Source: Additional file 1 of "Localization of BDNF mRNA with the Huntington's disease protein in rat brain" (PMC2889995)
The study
The authors use imaging in cultured rat cortical neurons and in rat brain sections to ask how huntingtin (Htt), the Huntington's disease protein, is distributed relative to BDNF mRNA and to proteins involved in RNA processing and transport.

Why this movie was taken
It is the live-cell part of the work. Cultured rat cortical neurons (typically transfected at 5 days in vitro) carry three plasmids: NLS-MS2-Venus, a reporter RNA with MS2 binding sites followed by the short (0.35 kb) mouse BDNF 3'UTR, and RFP-tagged Htt480-17Q. They were imaged 18-24 h after transfection on a confocal microscope with a 40x oil objective. Green is NLS-MS2-Venus, used to detect the BDNF 3'UTR reporter mRNA; red is RFP-Htt480-17Q. Layout: top left green, top right red, bottom left merge (overlap appears yellow), bottom right empty. Imaging lasted 610.2 s; the file has 30 frames, about 20 s apart (15 s frame time, 5 s interval). No clock or scale bar is visible in the frames.

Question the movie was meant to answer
How are the Htt signal and the BDNF 3'UTR reporter signal distributed in living neurons, and how does each behave over time?

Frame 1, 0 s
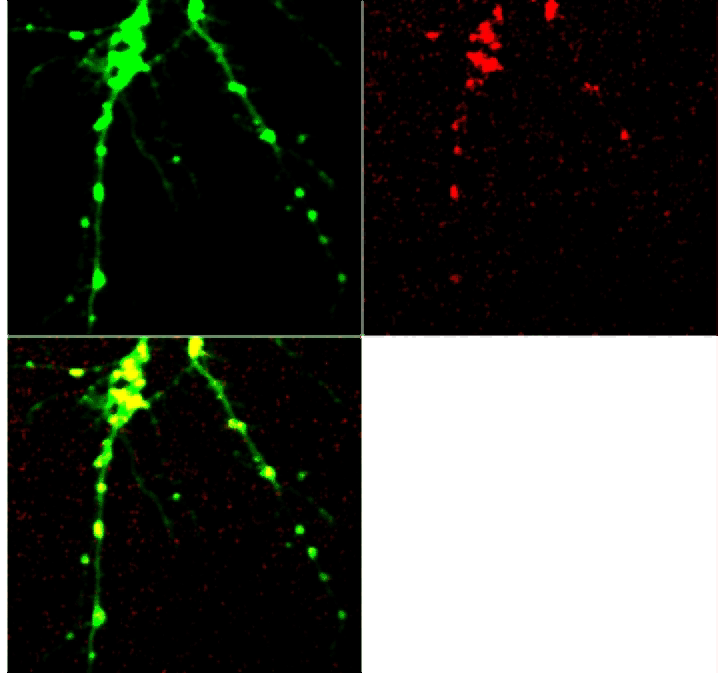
These cultured rat cortical neurons are carrying BDNF reporter RNA and a huntingtin fragment out into their processes. Neurons normally pack such mRNAs with RNA-binding proteins into granules that motors move along microtubules or that dock locally, placing translation near synapses. Venus is fused to the MS2 coat protein, whose NLS draws unbound protein into the nucleus, so cytoplasmic Venus is taken to report RNA bearing the short BDNF 3'UTR. Htt480-17Q has a normal-length polyglutamine tract; huntingtin is known from other work to associate with motor complexes. The movie tests whether the two share structures and move together.

At the start, both are already distributed. Venus fills a thick region, probably the soma or a proximal dendrite, whose dark gaps may be vacuoles or organelles, then continues faintly along two long processes studded with bright foci. Htt is patchier: it concentrates in the thick region and in several larger foci along both processes, where it coincides with Venus, while many small distal foci show Venus with little detectable Htt. The largest foci may be varicosities pooling both proteins rather than single granules, and Htt weak enough to sink into the noise could be missed. One frame cannot show transport.

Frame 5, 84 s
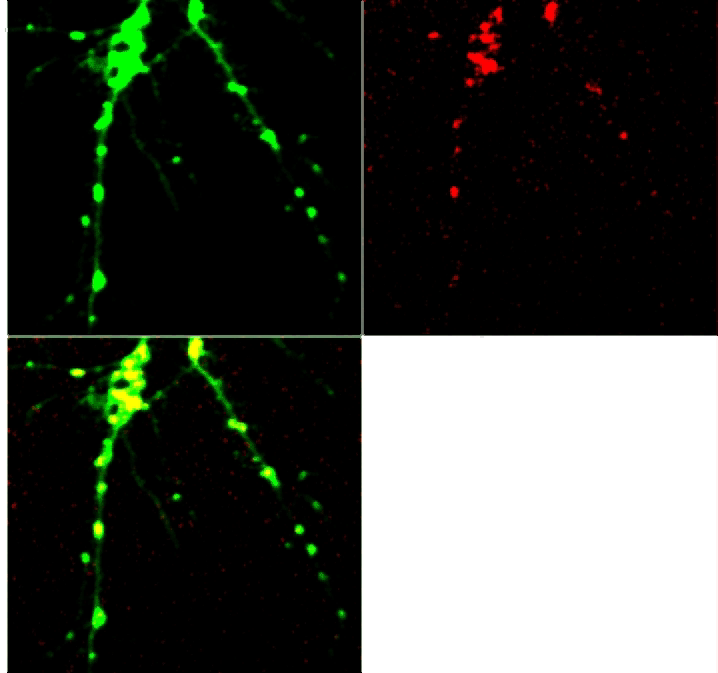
Most of the reporter and Htt is held in place on this timescale. The large foci along both processes keep their positions for 84 s, and those rich in Htt still coincide with Venus. This fits docked granules or varicosities that retain both molecules; in hippocampal neurons imaged 17-24 h after transfection, about 80% of MS2-tagged CaMKIIα mRNA granules were confined over 10 min, and moving BDNF mRNA granules averaged only 0.1-0.2 µm/s [PMC10914971]. Even that pace covers several micrometres between samples, so brief runs could be missed.

The clearest change is at the distal large focus on the second process. At 0 s a smaller Venus bead already lies just beyond it. From about 42 s the gap between them fills with Venus, so bead and focus become one elongated body, while detectable Htt stays compact. The far edge does not advance, so this is pooling of cytoplasm or reporter between neighbouring swellings rather than outgrowth. On the nearby side branch, a diffuse Venus streak becomes a compact focus closer to the main process, suggesting local movement or condensation.

Htt fades in the most distal large focus of the first process, but Htt detected across the whole field falls too, by roughly a quarter, together with its background noise. Bleaching, focus or detection changes therefore explain the fading as well as local loss does.

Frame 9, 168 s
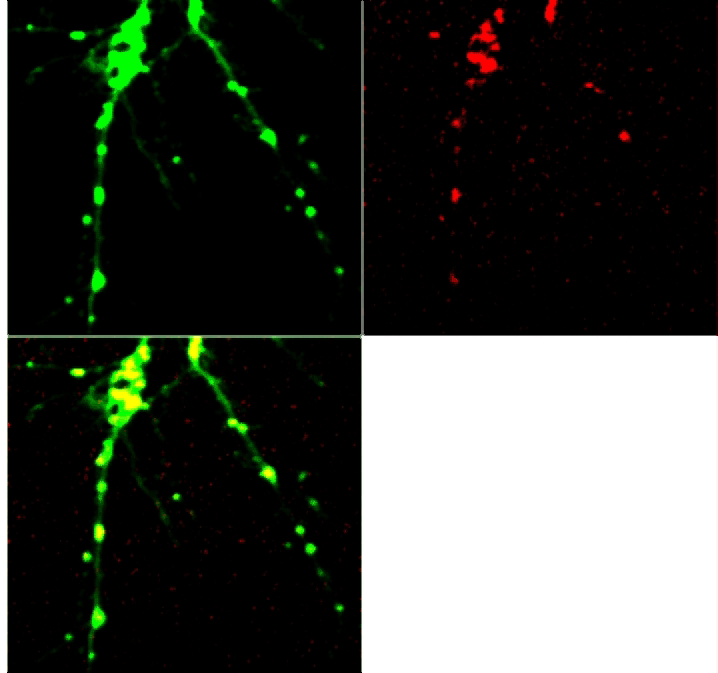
Most reporter and Htt is still anchored, but the cell is now moving some of it slowly. On the first process, the middle varicosity-like focus shifts distally by about a quarter of its length between about 105 and 147 s, then eases slightly back. Htt moves with Venus, consistent with both sitting in one structure, though this does not show that they bind.

Movement runs in both directions. On the fine neurite linking the thick region to the second process, a Venus streak leaves the thick region's edge at about 105 s and travels toward the second process, without clear Htt, while a smaller Venus bead stays behind at the edge. Along the thin distal branch beyond the second process, the two outermost Venus foci creep toward the cell while the brighter foci behind them nearly stay put. A faint focus on a separate far process also creeps back along it. None of these creeping foci shows clear Htt. Opposite directions and unequal speeds argue against stage drift. The slow inward creep could be shortening or tension in fine neurites; the outward streak fits slow transport or cytoplasm pushed along the neurite.

At the second process's distal large focus, the joined bead is being drawn in, so the elongated body shortens. Htt is visible again in the first process's most distal large focus, so its earlier fading was probably not permanent loss.

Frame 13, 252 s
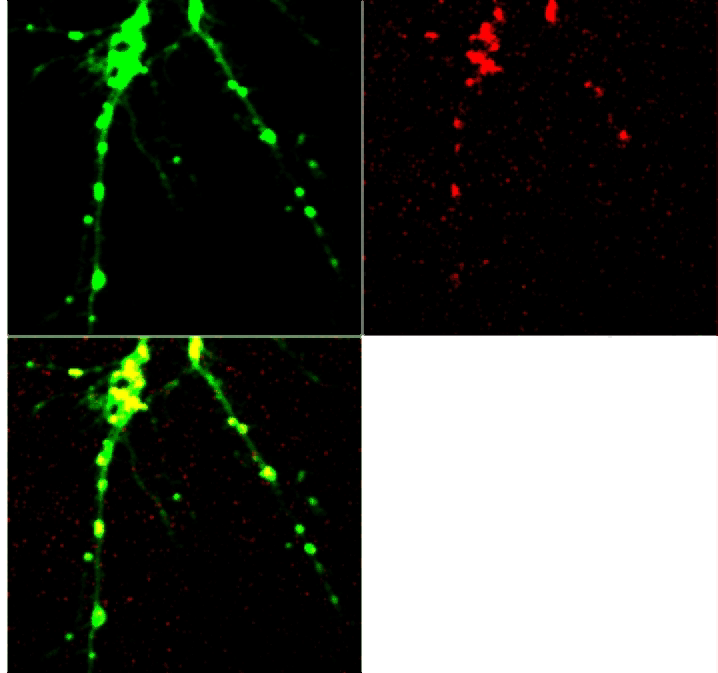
The neuron keeps most reporter and Htt anchored while slow inward movement continues in its thin distal branch. The outermost Venus focus barely moves until about 210 s, then creeps faster toward the cell. The next focus shifts less, narrowing the gap, while the two bright foci behind it hold position. Unequal movement means the branch is not sliding as a unit; local shortening or slow retrograde transport could both explain it. The faint focus on the separate far process also keeps drifting inward. In contrast, the Venus streak on the linking neurite keeps moving away from the thick region toward the second process and joins a Venus focus already sitting partway along it.

At the second process's distal large focus, the neighbouring Venus bead has now been drawn in, leaving a rounder focus around compact Htt. On the first process, the middle varicosity-like focus eases back past its starting position with Venus and Htt still together, so both probably ride with the same structure. From about 190 s the smaller focus just proximal to it also starts toward the thick region, carrying its Htt. Htt brightness recovers together with its background noise, which points to changed detection rather than more protein, so isolated specks should not be read as new granules.

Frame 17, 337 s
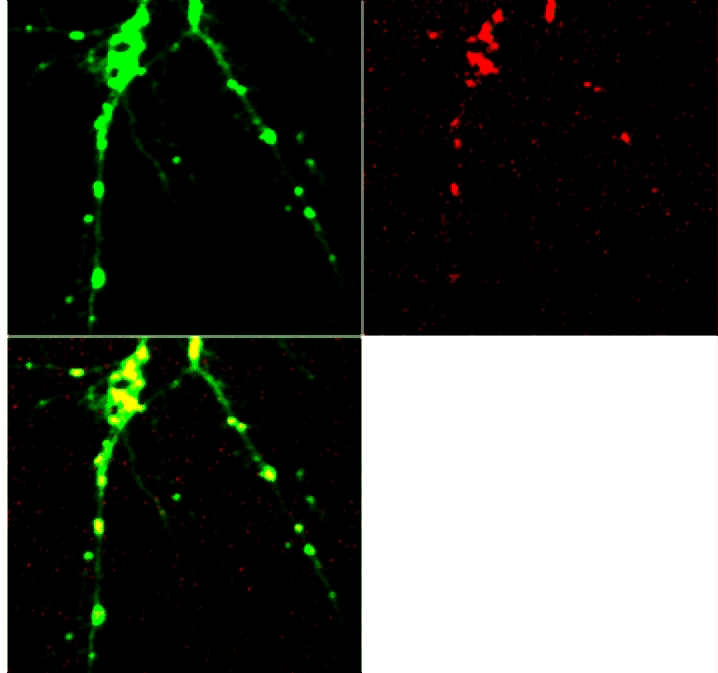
The neuron still anchors most reporter and Htt, and the slow creep toward the cell now brings two mixed structures together. On the first process, the focus just proximal to the middle varicosity moves steadily toward the thick region, and by about 316 s Venus fills the gap to the Venus mass ahead. Its Htt spot shifts with it but stays well apart from the Htt spot already in that mass. The middle varicosity moves less than half as far, the large focus beyond it slightly less again, and the focus near the process's visible end not at all. This graded movement suggests local shortening or cytoskeletal tension in the shaft, with both molecules carried along in a shared swelling. Slow retrograde transport remains possible, and co-movement alone does not show binding.

In the second process's thin distal branch, the outermost Venus focus keeps creeping inward, and the next one closes on the two bright foci, which stay nearly fixed. On the fine neurite linking the thick region to the second process, the Venus streak that moved away from the thick region stops and draws up into a compact focus, without clear Htt. It probably docks or condenses there. No fast run is resolved at this sampling.

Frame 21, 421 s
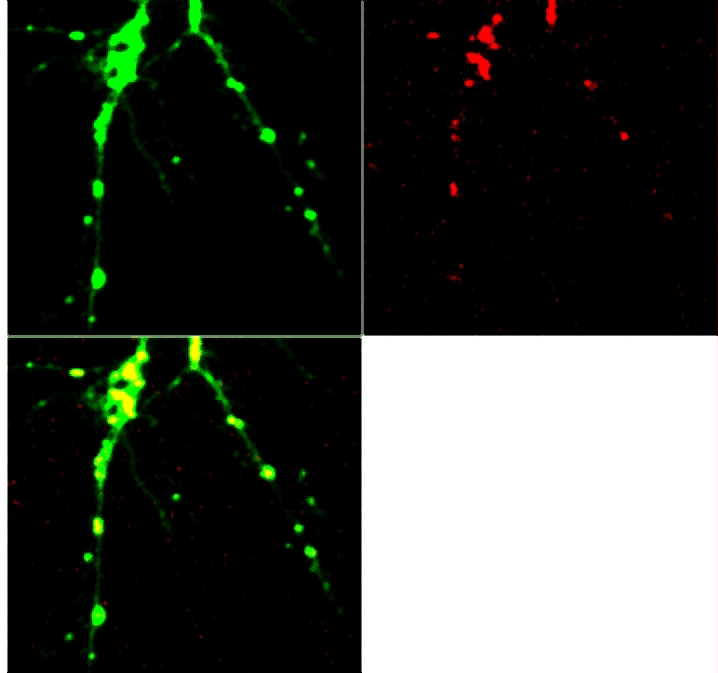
The thick region now pulls in its own side. Between about 337 and 400 s, the pointed spur that faced the second process, where the linking neurite attaches, withdraws, and the Htt patch filling its base swings in with it to lie along the thick region's edge. Venus and Htt withdraw together, as expected if the membrane and cytoplasm retract. The linking neurite's attachment becomes faint and spread out, so loss of tension or adhesion there is likely, though neither is reported directly.

On the first process, the mixed structure that joined the proximal Venus mass continues inward. Its Htt spot hardly moves until about 400 s, then steps closer to the Htt spot that stays put, while the middle varicosity nearly holds still. This weakens my earlier idea that the shaft shortens as a unit: a swelling or cargo sliding along it, or very local contraction, fits better.

The outermost Venus focus in the second process's thin branch also continues inward, without clear Htt. From about 379 s the branch bends just beyond the bright foci, where the next small focus has arrived, suggesting that the neurite slackens or buckles as material is drawn in. Elsewhere, most reporter and Htt remain anchored, and the second process's distal large focus is compact, with Htt inside it.

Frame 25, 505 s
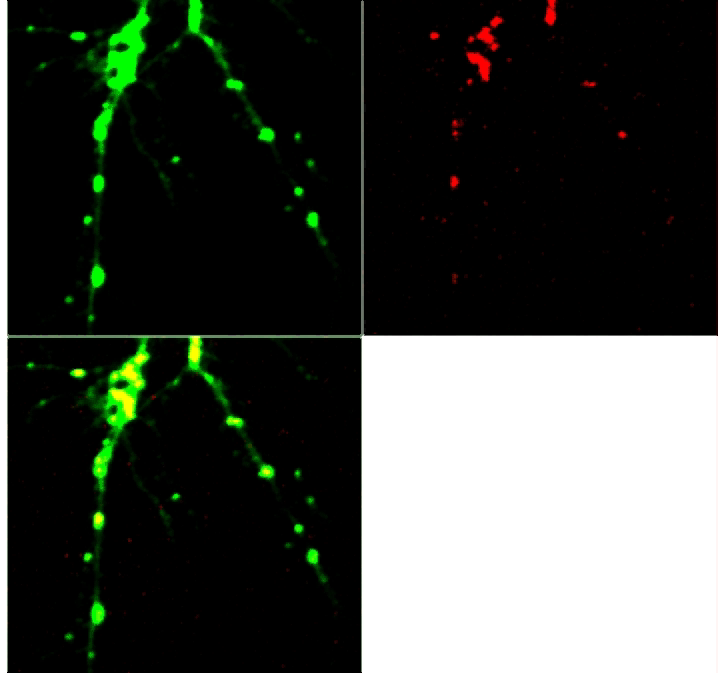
The neuron now draws the first process's middle varicosity toward the thick region by about a quarter of its length, mostly before about 484 s, with Htt and Venus moving together. In the Venus mass ahead, the two Htt spots draw nearer without fusing. The varicosity's renewed movement brings local shaft shortening or tension back into play. Slow sliding of separate swellings remains possible, whereas the nearly fixed Venus focus beside the shaft argues against stage drift.

In the second process's thin branch, the outermost Venus focus keeps moving inward. The next focus, which has crept inward for minutes, now meets the bright focus ahead: between about 463 and 484 s that focus lengthens outward and takes it in, as the bend disappears. This probably reflects pooling of cytoplasm as the slack segment is gathered up; fusion of RNA granules cannot be established. Faint Htt overlaps this focus before and after, so my Venus-only reading of the distal foci may partly reflect Htt's weak signal.

On the second process, the two touching lobes of the proximal large focus, each with Htt, close into nearly one body. Swellings are thus joining at several sites, with Htt and reporter carried together where both are present.

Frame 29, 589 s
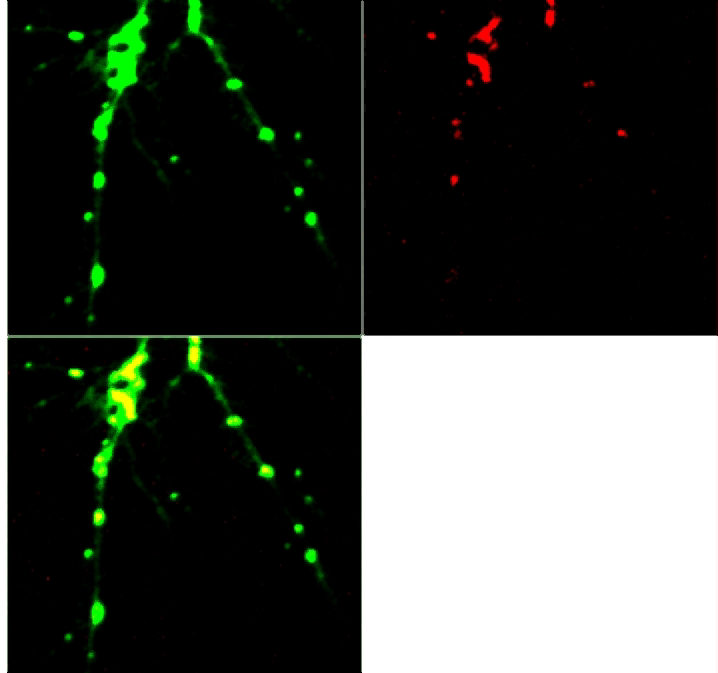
The neuron ends the recording with most reporter and Htt still anchored, and the inward pull is weakening but not over. The first process's middle varicosity keeps easing toward the thick region, more slowly than before, with its Htt and Venus together, while the distal large focus barely moves. The small Venus focus beside the shaft, fixed in the previous interval, now creeps cellward too. In the Venus mass that absorbed the earlier mover, the two Htt spots have stopped approaching and stay separate. Joining of the Venus signal therefore did not bring fusion of the Htt spots, which probably sit in distinct retained structures within shared cytoplasm. On the second process, by contrast, the two lobes of the proximal large focus have rounded into one body in which separate Htt peaks are no longer clearly resolved.

In the second process's thin branch, the outermost Venus focus creeps cellward more slowly and the bright focus behind it shifts only slightly. Faint Htt there is intermittent, but Htt has dimmed across the whole field along with its background noise, so its absence in weak foci says little.

Over ten minutes, Htt and reporter share many structures and sometimes move slowly together, consistent with a common compartment or carrier. No fast shared run is resolved, and overlap in swellings cannot show that Htt binds or transports the RNA.

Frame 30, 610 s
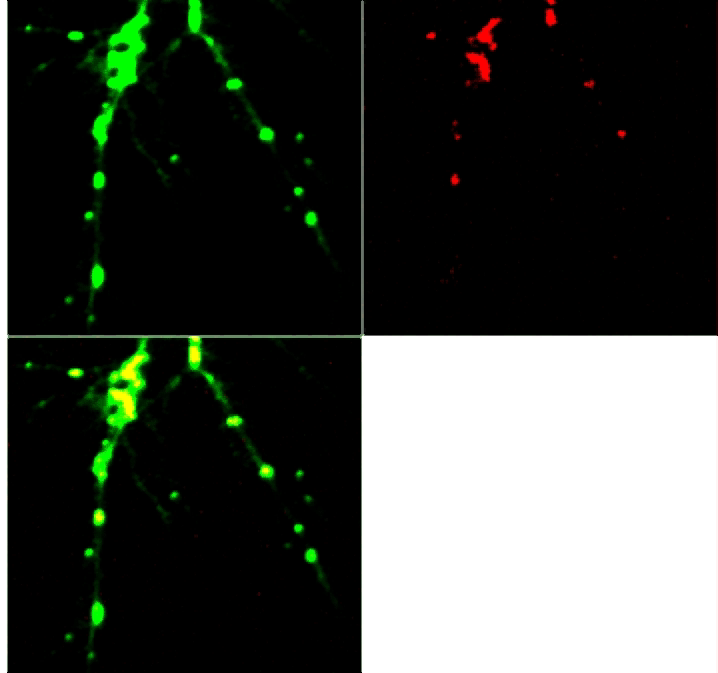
The neuron holds nearly all its reporter and Htt in place over this last 20 s, including in the first process's middle varicosity, where Htt and Venus still coincide, and in the large foci along the second process. The inward pull may have paused, but at its recent pace it would barely show in one interval.

The one possible change is in the Venus mass that absorbed the earlier mover: its far end tapers slightly outward, and the Htt spot farther from the thick region sits marginally farther out. This could be a small elastic recoil as tension eases, but one interval this small cannot separate that from flicker. The two Htt spots remain separate, which again favours distinct retained structures inside shared cytoplasm. In the first process's most distal large focus, Htt is now close to the noise while Venus is strong. Since detected Htt has fallen by roughly half across the whole field since the start, bleaching or reduced detection could account for this, so it does not show that Htt has left the reporter.

The recording thus ends with mostly anchored, partly shared compartments, and direct Htt–RNA binding remains untested.

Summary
The neuron keeps BDNF reporter RNA, read out by Venus, and the huntingtin fragment in the thick region and in swellings or granules along its processes. In other work, most MS2-tagged mRNA granules in neurons imaged at a similar time after transfection were confined, and moving BDNF mRNA granules averaged 0.1-0.2 µm/s [PMC10914971]. Here, most large foci hold position or shift only slightly over 610 s, and slow, local movement is superimposed.

On the second process, a Venus bead just beyond the distal large focus joins it from about 42 s and is drawn in by 252 s. Between about 105 and 252 s, a Venus streak moves from the thick region along a fine linking neurite toward the second process, then stops and compacts. From about 190 s, a focus carrying both molecules on the first process creeps toward the thick region; its Venus joins the proximal mass by about 316 s. The spur of the thick region facing the linking neurite withdraws between about 337 and 400 s, with its Htt. The middle varicosity then moves cellward by about half its length by the end, Htt and Venus together. On the second process's thin branch, the outermost Venus focus moves cellward throughout, and the next one is taken in by the bright focus ahead at 463-484 s. Movement slows toward the end. Opposite directions and unequal speeds rule out simple stage drift, but local contraction, sliding swellings and slow transport all remain possible.

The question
The movie answers this partly. Htt and reporter overlap in the thick region and larger foci throughout. The brighter distal Venus foci also carry weak Htt in most frames, whereas the outermost small foci have none detectable even averaged over time. Most of both signals is stationary, and a few shared foci move slowly together (168, 337 and 505 s). Detected Htt falls by roughly half over the recording, along with its background noise, while Venus falls only about a tenth; late absence of Htt may therefore be bleaching or reduced detection.

The movie does not show that Htt binds or carries the RNA, because swellings would pool both. Sampling every 20 s could miss fast runs. Without a reporter lacking MS2 sites, some cytoplasmic Venus could be unbound protein, and the coat protein alone forms immobile spots in some neurons by 22-24 h [PMC10914971].

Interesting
First, the second process's proximal large focus is two touching lobes at 0 s, each with Htt and Venus; they are farthest apart at about 210-337 s and close into one body by 505-526 s. Both molecules may share a compartment that stretches and rounds up. I am confident of the shape change but unsure of its cause; faster imaging with a membrane marker would separate granules from swellings.

Second, two Htt spots on the first process stay separate for almost five minutes after the surrounding Venus joins. Htt may sit on discrete organelles or assemblies. I am fairly confident they are separate; organelle markers and photobleaching would test whether each retains its own Htt.

Third, a faint neurite still extends beyond the thin branch's inward-moving material at 505 and 610 s. The focus may have slid along the neurite rather than been pulled in with its tip. My confidence is low because the signal is weak; a membrane label plus microtubule or myosin inhibitors would distinguish transport from contraction.

